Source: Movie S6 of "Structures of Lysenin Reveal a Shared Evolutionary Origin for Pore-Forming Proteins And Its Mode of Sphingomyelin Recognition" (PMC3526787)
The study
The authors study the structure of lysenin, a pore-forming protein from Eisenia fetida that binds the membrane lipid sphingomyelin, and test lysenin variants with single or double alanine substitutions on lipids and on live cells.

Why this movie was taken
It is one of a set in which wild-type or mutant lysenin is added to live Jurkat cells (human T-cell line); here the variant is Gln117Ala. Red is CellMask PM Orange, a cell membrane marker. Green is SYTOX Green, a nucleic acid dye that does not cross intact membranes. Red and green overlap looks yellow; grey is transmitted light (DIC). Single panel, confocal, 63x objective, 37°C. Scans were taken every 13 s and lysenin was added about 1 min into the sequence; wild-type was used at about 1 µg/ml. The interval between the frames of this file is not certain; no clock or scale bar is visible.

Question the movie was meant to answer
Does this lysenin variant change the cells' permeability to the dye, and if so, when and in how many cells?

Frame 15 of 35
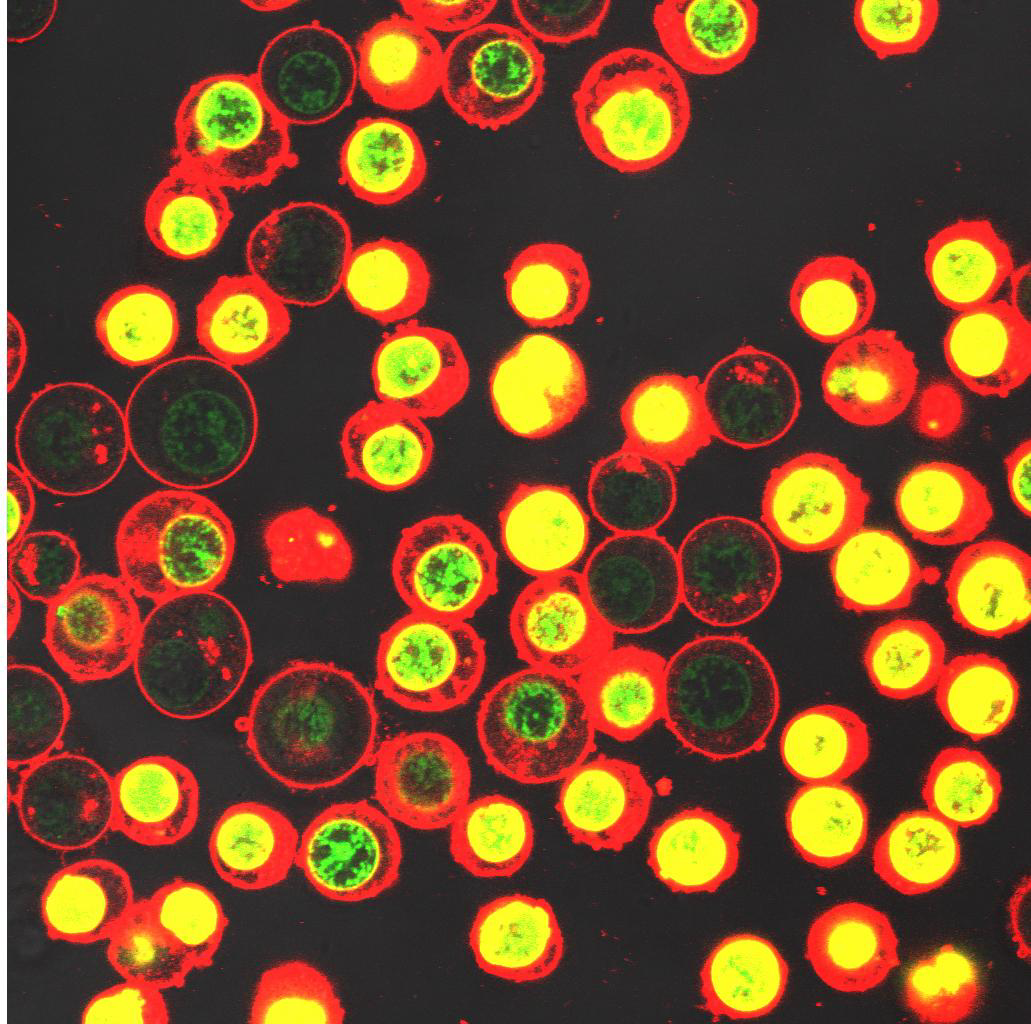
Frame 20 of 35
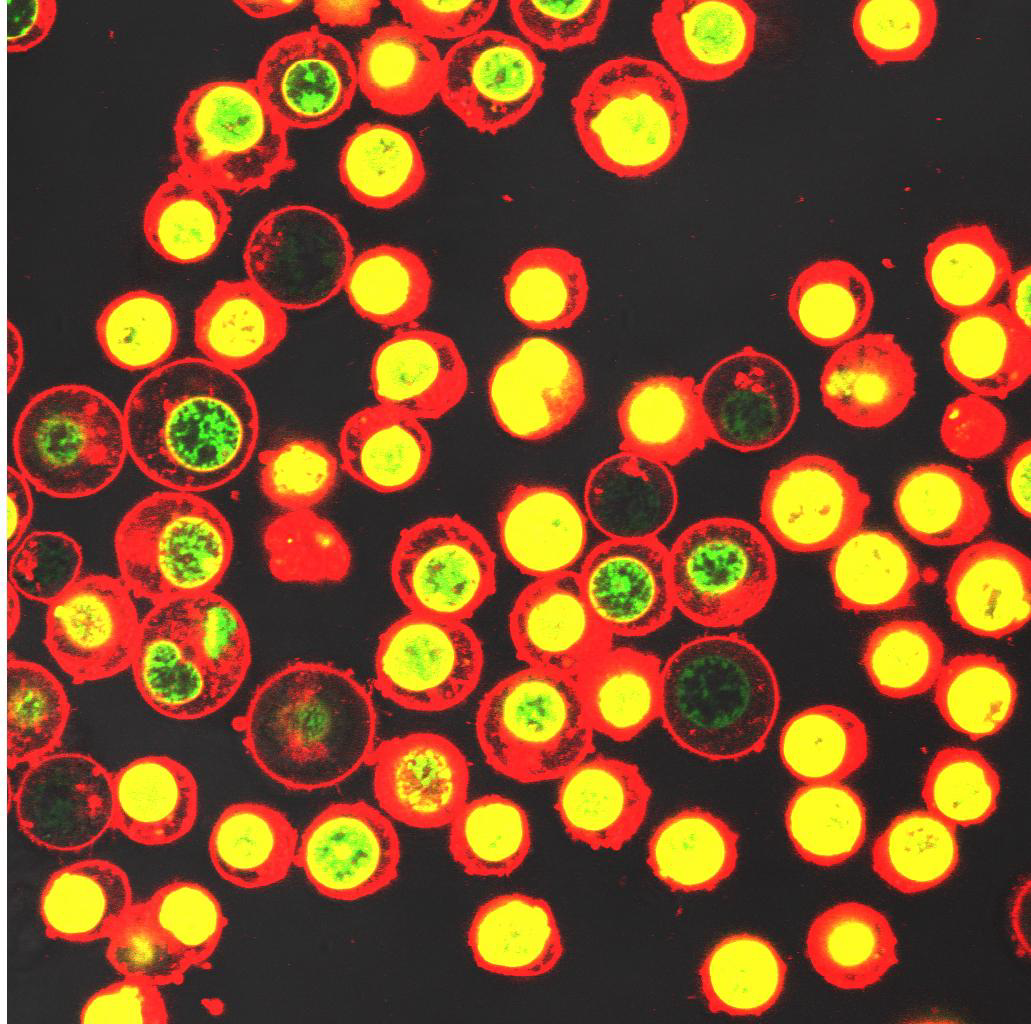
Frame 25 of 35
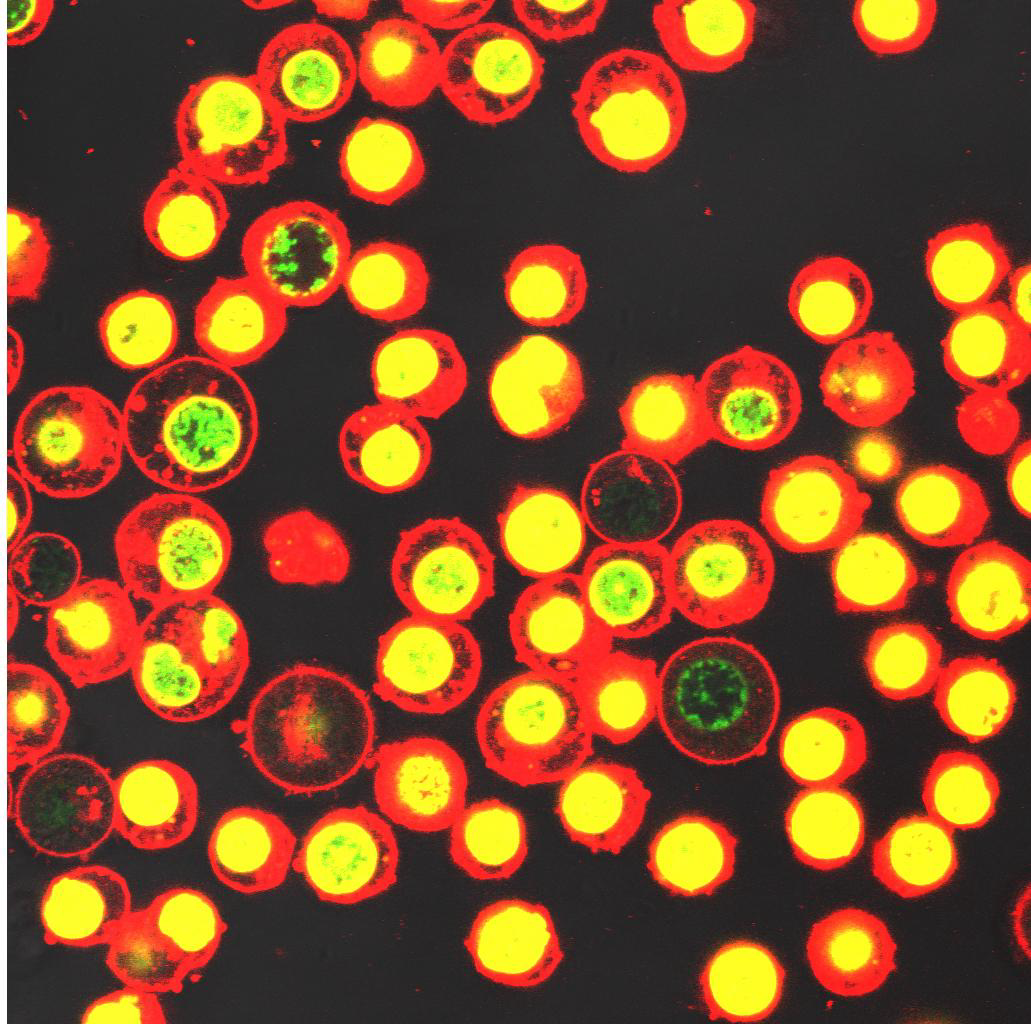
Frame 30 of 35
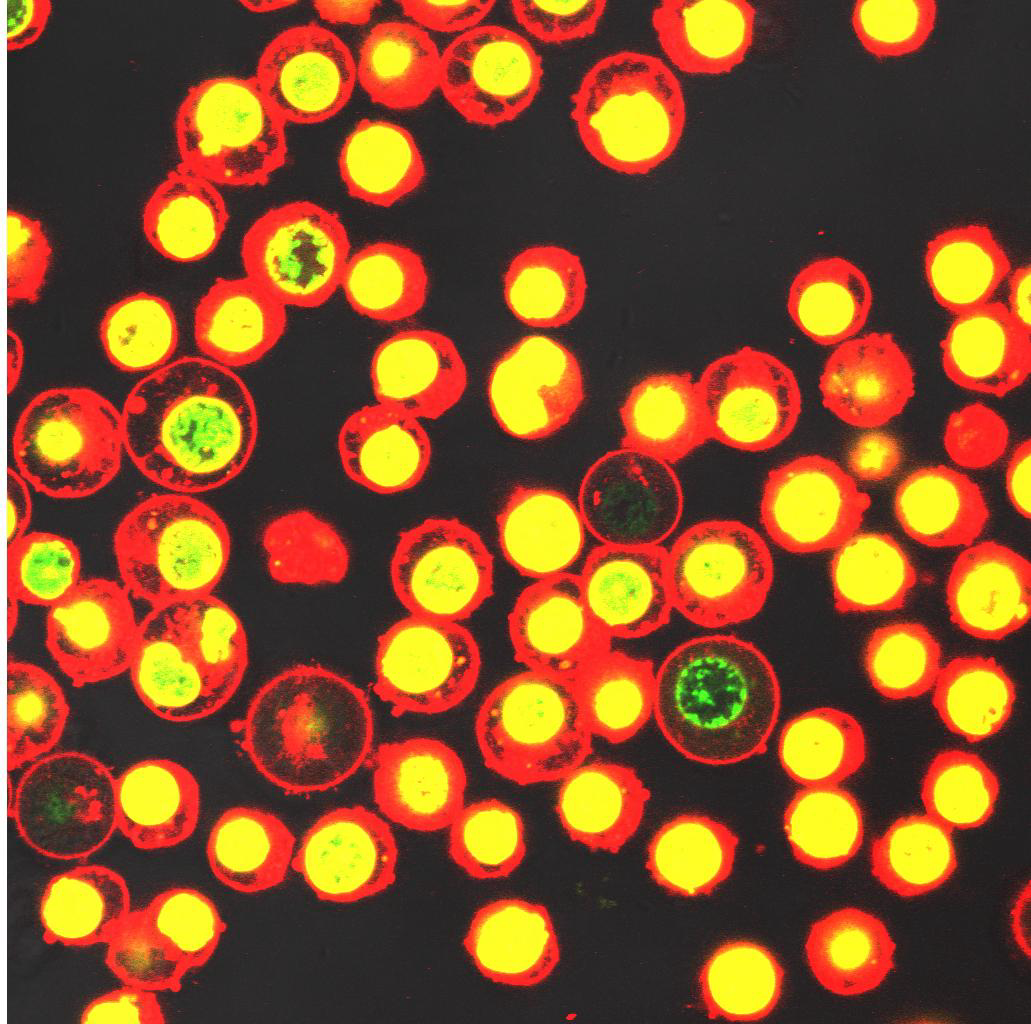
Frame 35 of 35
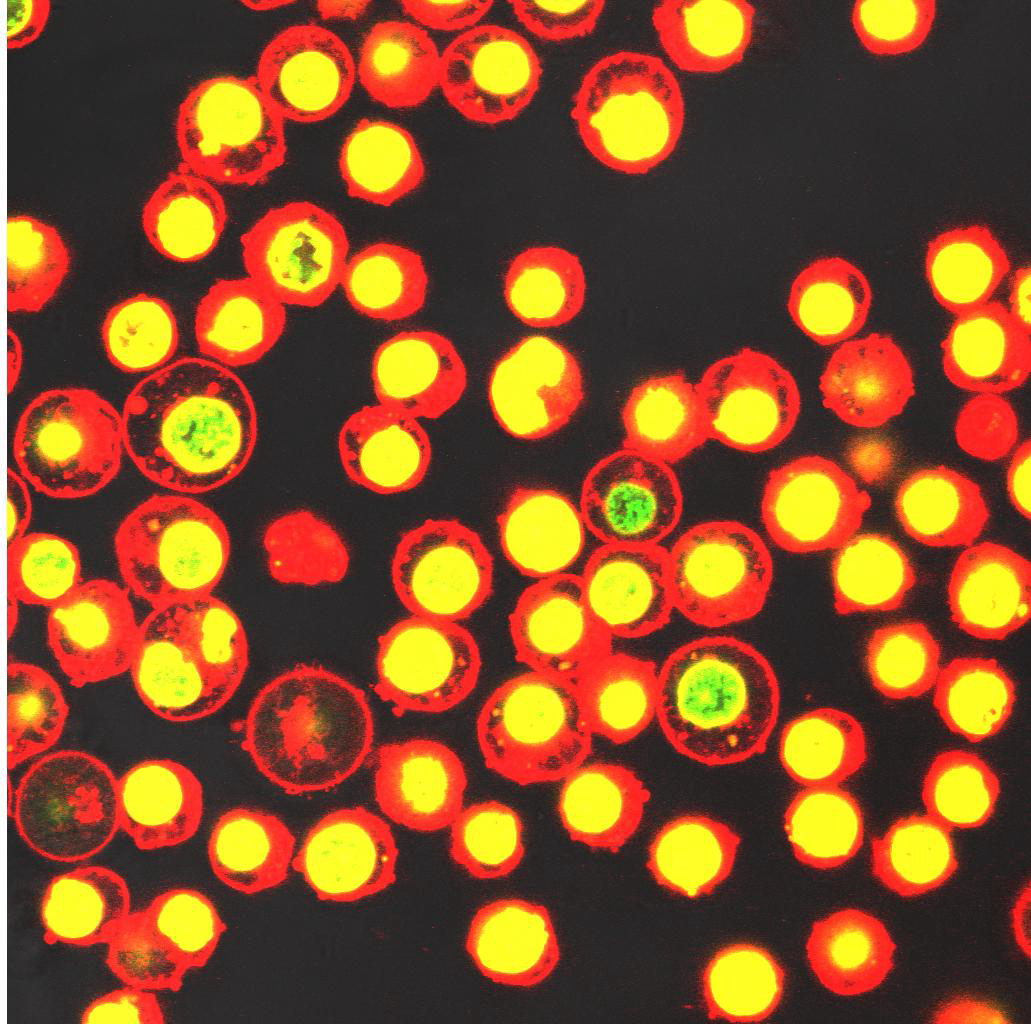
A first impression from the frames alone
One cell stays half-permeable for many frames: chromatin takes up SYTOX slowly as a beaded rim while the cytoplasm stays nearly free of CellMask. Seen: most cells go from dim to saturated in two or three frames. This cell brightens gradually over about fifteen. SYTOX marks a ring of separate foci at the nuclear edge, then a network with a central body, and fills further only from about frame 31. Its outline stays wide throughout, and CellMask enters the cytoplasm late. Inference: the plasma membrane can hold a graded, long-lived leak, perhaps through very few pores, partial assemblies or a balance between pore formation and removal. This is the clearest sign that failure is not simply all-or-none with this variant. The beaded rim also suggests chromatin gathered at the nuclear edge long before full dye entry.

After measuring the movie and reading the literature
One cell leaks slowly before it fills
In one of 61 measured T cells exposed to a weakened earthworm toxin, a normally excluded DNA dye seeped in over about 17 frames at a growing rate; it is the far end of a range of slow-filling cells in the same film, not a separate kind.

Tests that would settle the cause - raw linear intensities, z-stacks, a dose series, dyes of different size, blocking repair - cannot be run on this file. What follows is one cell described against its neighbours.

Jurkat cells given the weakened lysenin variant Gln117Ala swell, and most nuclei then become bright with SYTOX Green within two or three frames. One swollen cell did not. Its nuclear dye signal rose from frame 13 to 30, doubling about every 3.6 frames, and it was partly lit for 15 frames against a median of 2 in 61 cells. The nucleus kept its size and place, and the signal was unsaturated for most of the climb. Its outline stayed wide and its cytoplasm took up little CellMask. The observation is confirmed.

The interpretation is only partly supported. That dye entry is not always abrupt is seen: 11 of 61 cells here, 7 of 40 and 5 of 40 in two presumed single-mutant movies, and 0 of 17 in the presumed wild-type movie were partly lit for six or more frames. The wild-type zero is weak. The picked cell is the end of that tail. By time from low to high signal it barely exceeds the next cell (8.8 against 8.4 frames), and a cell in another movie is slower by that measure and by doubling time, though its nucleus is poorly in section.

A constant leak should fill the nucleus at a constant rate, whereas this cell accelerated. Pores building up slowly is therefore the simplest reading, but pores were not seen, the display curve is unknown and short windows do not separate the two shapes well. Slow cells failed later in two movies but not significantly in three. The interior filled at frame 31, yet the step was smaller than usual, and most slow cells lack a typical jump, so I do not claim two stages.

The beaded rim was present by frame 8, at baseline dye level, so it is not a result of slow dye uptake. Other dim nuclei tend the same way in this movie, but small and changing samples, focus shifts and one contrary frame in mmc6 leave this suggestive. Low CellMask does not go with slow uptake across cells.

The source paper gives whole-field timing and two time points. Controllable lysenin permeability in Jurkat cells is known (PMC7290483), and nuclear accumulation is known to shape SYTOX curves (PMC5574961). What is left is a per-cell record of gradual dye entry: modest, and from a limited literature search.

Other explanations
1. Steady long-lived leak from very few pores or partial assemblies (first reader). For: about 17 frames without collapse. Against: the rise accelerates, unless the display is strongly nonlinear. About 0.15.
2. Balance of pore formation and repair. For: lysenin triggers calcium influx and repair responses in monocytic lines (PMC7914786 abstract). Against: the listed buffer has no calcium, and there is no plateau or dip in this cell. Not tested. About 0.1.
3. Dye-side effects: slow nuclear accumulation or slow access to compact chromatin. For: nuclear accumulation shapes SYTOX kinetics; interior fills last. Against: most neighbours fill in 2-3 frames in the same dish. About 0.2.
4. Focus or display artefact. Against: steady nuclear radius and centre, unsaturated to about frame 28-30. No z-stack exists. About 0.05.
Beaded rim: in this cell it predates the dye rise. Dim nuclei in the main movie: median core/rim 1.16 at frames 1-2 (n=20, 14), 0.63 at frame 10 (n=7, IQR 0.38-0.78). Presumed double mutant: 1.0-1.1 through frame 12 (n=11-22), n of 2 or fewer later. Against: mmc6 was 0.73 at frame 5 (n=22) but 1.02 at frame 6 (n=8); samples shrink as cells fill, and focus shifts at mixing. The link to swelling is suggestive only; absence of swelling in the double mutant was judged by eye.

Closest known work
Nearest, PMC7290483 (opened in part): lysenin on Jurkat cells with propidium iodide; plate-reader readings every 5 min plus microscopy, and permeabilization halted by chitosan with viability kept. Same toxin and cell line, controllable permeability; no single-cell time course in the passages read. What is left as new is only a per-cell dye curve with a long accelerating phase.
PMC5574961 (opened in part): single-cell SYTOX Green kinetics after ultrasound; nuclear accumulation and dye concentration set the rate. Same readout, different injury.
PMC7914786 (opened in part): lysenin on monocytic lines, percentage of propidium-positive cells by flow cytometry; no single-cell time course found.
PMC3171411 (opened in part): low-dose perforin, calcium entry in Jurkat cells that exclude propidium iodide; graded injury, other protein.
PMC3526787 (source, opened): whole-field timing.
PMC4865846, PMC4823867, PMC6502846 (openings only, not opened): lysenin pore structure and complement pore assembly.

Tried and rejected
Distinct two-stage failure as a general rule: only 3 of the 18 slowest listed cells had a largest step of 70 or more, and this cell's was 42 against a median of 79; withdrawn.
Contraction at frame 31: peak-of-red radius fell 63 to 58 px, but the outer edge held at 67.5-67.8 px, so the membrane band thickened inwards. No shrinkage at dye entry in the population (post/peak ratio 0.99-1.01).
Low cytoplasmic CellMask as a mark of slow leaks: rho -0.12 main, 0.04 mmc5, 0.17 mmc6, none significant; 0.50 in mmc4 and 0.47 in mmc8, which is the opposite direction.
Nuclear area and slow rise: rho 0.17, p=0.2 in main; 0.56, p=0.02 in mmc4.
Wild-type cells with long 30-160 times (up to 13.8 frames) rise fast and then fill slowly; a different curve, but it shows that the choice of measure matters.
Two main-movie cells that never filled, (304,736) and (54,814), appear to have nuclei out of the section and were not used. Long double-mutant values were not checked cell by cell.
Needed but impossible here: raw linear intensities, z-stacks, dose series, graded-size dyes, blocking repair.

